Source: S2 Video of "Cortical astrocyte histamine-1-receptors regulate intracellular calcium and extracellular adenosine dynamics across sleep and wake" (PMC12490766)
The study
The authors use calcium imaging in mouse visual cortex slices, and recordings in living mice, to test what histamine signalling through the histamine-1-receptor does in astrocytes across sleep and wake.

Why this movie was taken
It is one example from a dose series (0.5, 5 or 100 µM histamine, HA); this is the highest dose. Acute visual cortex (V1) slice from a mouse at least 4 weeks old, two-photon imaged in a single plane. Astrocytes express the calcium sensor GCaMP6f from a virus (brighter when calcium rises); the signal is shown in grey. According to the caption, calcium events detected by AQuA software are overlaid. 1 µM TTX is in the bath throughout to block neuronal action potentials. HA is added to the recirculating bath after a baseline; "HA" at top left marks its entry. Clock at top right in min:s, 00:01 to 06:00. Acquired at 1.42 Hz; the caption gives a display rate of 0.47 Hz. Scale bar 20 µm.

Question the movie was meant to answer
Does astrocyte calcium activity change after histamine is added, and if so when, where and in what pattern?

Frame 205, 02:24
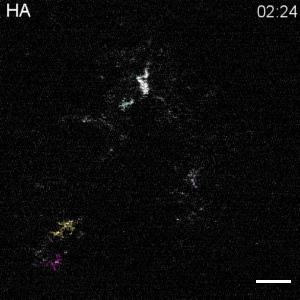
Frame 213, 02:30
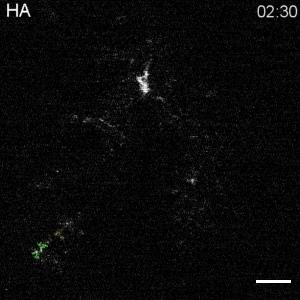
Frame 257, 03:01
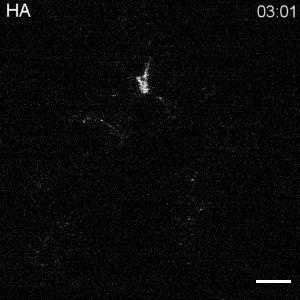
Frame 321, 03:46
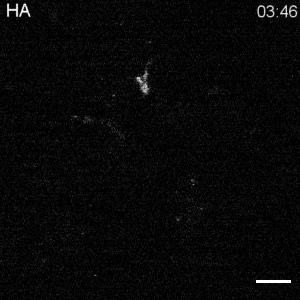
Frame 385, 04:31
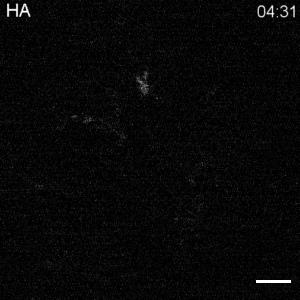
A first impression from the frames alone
The core holds a calcium plateau for minutes after its mesh has cleared. The mesh is essentially dark by 02:24, but the core remains bright at 03:01, decays to 04:31 and is still above its pre-histamine level at 06:00, while the faint patch to its right stays near baseline. Soma and fine processes appear to follow different regimes: sustained versus adapting. Store-operated entry, slower somatic clearance or continuing H1 drive could explain it. Local damage, poor health of this one cell, or a small focus shift onto the soma are alternatives.

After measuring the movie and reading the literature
One astrocyte body stays lit after histamine
After a strong dose of histamine, the body of one mouse cortical astrocyte stayed high in calcium for minutes while its fine branches dimmed within seconds; only one comparable spot was found in the paper's other movies, and similar behaviour is already published for noradrenaline.

What cannot be tested comes first: there is one in-plane responding soma in one movie at 100 µM, no reference dye, and no block of calcium entry or washout. Cause is therefore open.

What is seen is clear. The core took about 90 s to fall to half its peak; its mesh took about 6 s. Nearly four minutes after histamine arrived the core was still about five times its starting level above background. Three details need correcting. The mesh clears near 03:00-03:30, not 02:24, and ends slightly raised. The core does not hold a flat plateau: it peaks, holds a shoulder until about 03:30, then falls to a residue. And an endfoot-like strand also stays raised, so persistence is not exclusive to the soma.

Artefacts do not explain the difference. Core and mesh pixels of equal peak brightness still part company, although only 14 core pixels fall in that bin. The core stays in place. The neighbouring patch does not rise, but it moves by about a pixel and changes shape, so a small shift is real. The best control is S1 Video, which shows the same field and cell at 0.5 µM (baseline image correlation 0.89): the core-to-patch ratio stays 0.66-0.85 for six minutes, against a jump to 23 and an end value of 5 here.

It repeats poorly. With a criterion set after seeing the traces, 3 of 14 bright windows in S3 (50 µM histamine) and 1 of 14 in S4 (noradrenaline) were markedly slower than their surround; only 1 of 28 kept this up to two minutes, and 11 of 28 went the other way. Splitting S3 cells by baseline brightness gave 4 of 7 wild-type cells slower in the bright part and 3 of 7 faster. An unselected search found slow windows that were not soma-specific. So I claim a minutes-long somatic rise for this cell, not for cortical astrocytes.

Continuing agonist is plausible, since histamine recirculates; store-operated entry, slow clearance and an unhealthy cell all remain.

The paper, in the figures and passages opened, does not report it, and calls the response relatively brief. In this cell the AQuA overlay leaves the core at about 02:25 while dF/F0 is near 16. That is a caution about the readout for this cell.

The kind is known: strong locus coeruleus drive makes hippocampal astrocyte somata outlast their processes (PMC11089000), and noradrenaline gives a store-operated plateau in olfactory bulb somata (PMC8021869). What is left is one histamine example in cortex. Soma and process traces from the paper's nine 100 µM slices would settle whether it is common.

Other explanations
1. Focus shift onto the soma (about 0.05 as main cause; about 0.2 that it feeds the late residue). FOR: the patch moves and changes shape after histamine. AGAINST: the core rises about 25-fold and decays in place; core-to-patch ratio goes from 0.7-1.0 to 23 and back to 5.2, while in S1 it stays 0.66-0.85 for 6 min. A red reference was not recorded.

2. Sensor or display non-linearity (about 0.1 as main cause). FOR: GCaMP6f can saturate, and 8-bit display clips. AGAINST: in the matched bin mesh rises 113 on F0 2.8 and core 101 on 4.0, yet mesh falls fast; saturation is rare in the shoulder. It may flatten the early core.

3. Damage or poor health of this cell (about 0.15). FOR: one clear soma, incomplete recovery, and few matches elsewhere. AGAINST: stable baseline and recovery under way. Not testable here.

4. Overlay colour (below 0.02): absent from the core for most of 02:27-06:00 while dF/F0 is 3-17.

5. Bleaching or gain: wrong sign, flat background.

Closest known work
NEAREST: PMC11089000 (opened in passages). Hippocampal astrocytes in vivo: high arousal or 20 Hz locus coeruleus stimulation gives persistent soma activation outlasting gliapil by tens of seconds; weaker stimulation does not. Same: soma outlasts processes under strong drive. Left as new: histamine, cortex slice with TTX, and minutes rather than tens of seconds, in one cell.

PMC8021869 (opened in passages): NE gives peak then plateau in olfactory bulb astrocyte somata for as long as NE is applied; the plateau needs external calcium and SOCE. Differs: NE, no comparison with processes in what was read.

PMC11720743 (opened in passages): VTA astrocytes, NE; high-dose transients mean about 23 s, response much reduced in the second minute; processes lead somata. Goes against a universal plateau.

PMC4353298 (opened in passages): review; no histamine-astrocyte plateau found.

PMC12490766 (source) cites histamine work in Bergmann glia, hippocampus and olfactory bulb (refs 11-13). I did not find or open these, so a histamine plateau may already be in print.

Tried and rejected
First core box was placed below the soma and is not used. First drift test crashed; centroids used instead. First S3 cell finder found no outlines, redone in a check. Baseline-brightness split was confounded by spontaneous events and fading spots (negative fractions in some cells) and gave mixed half-decays; peak-centred windows against a ring were used next, also mixed. The unselected window search mostly returned low-amplitude spots and did not favour the soma reading. Focus shift, overlay colour, saturation, repeated frames and bleaching were tested and rejected as sole causes. A general soma-versus-process rule was dropped because the counts do not support it.

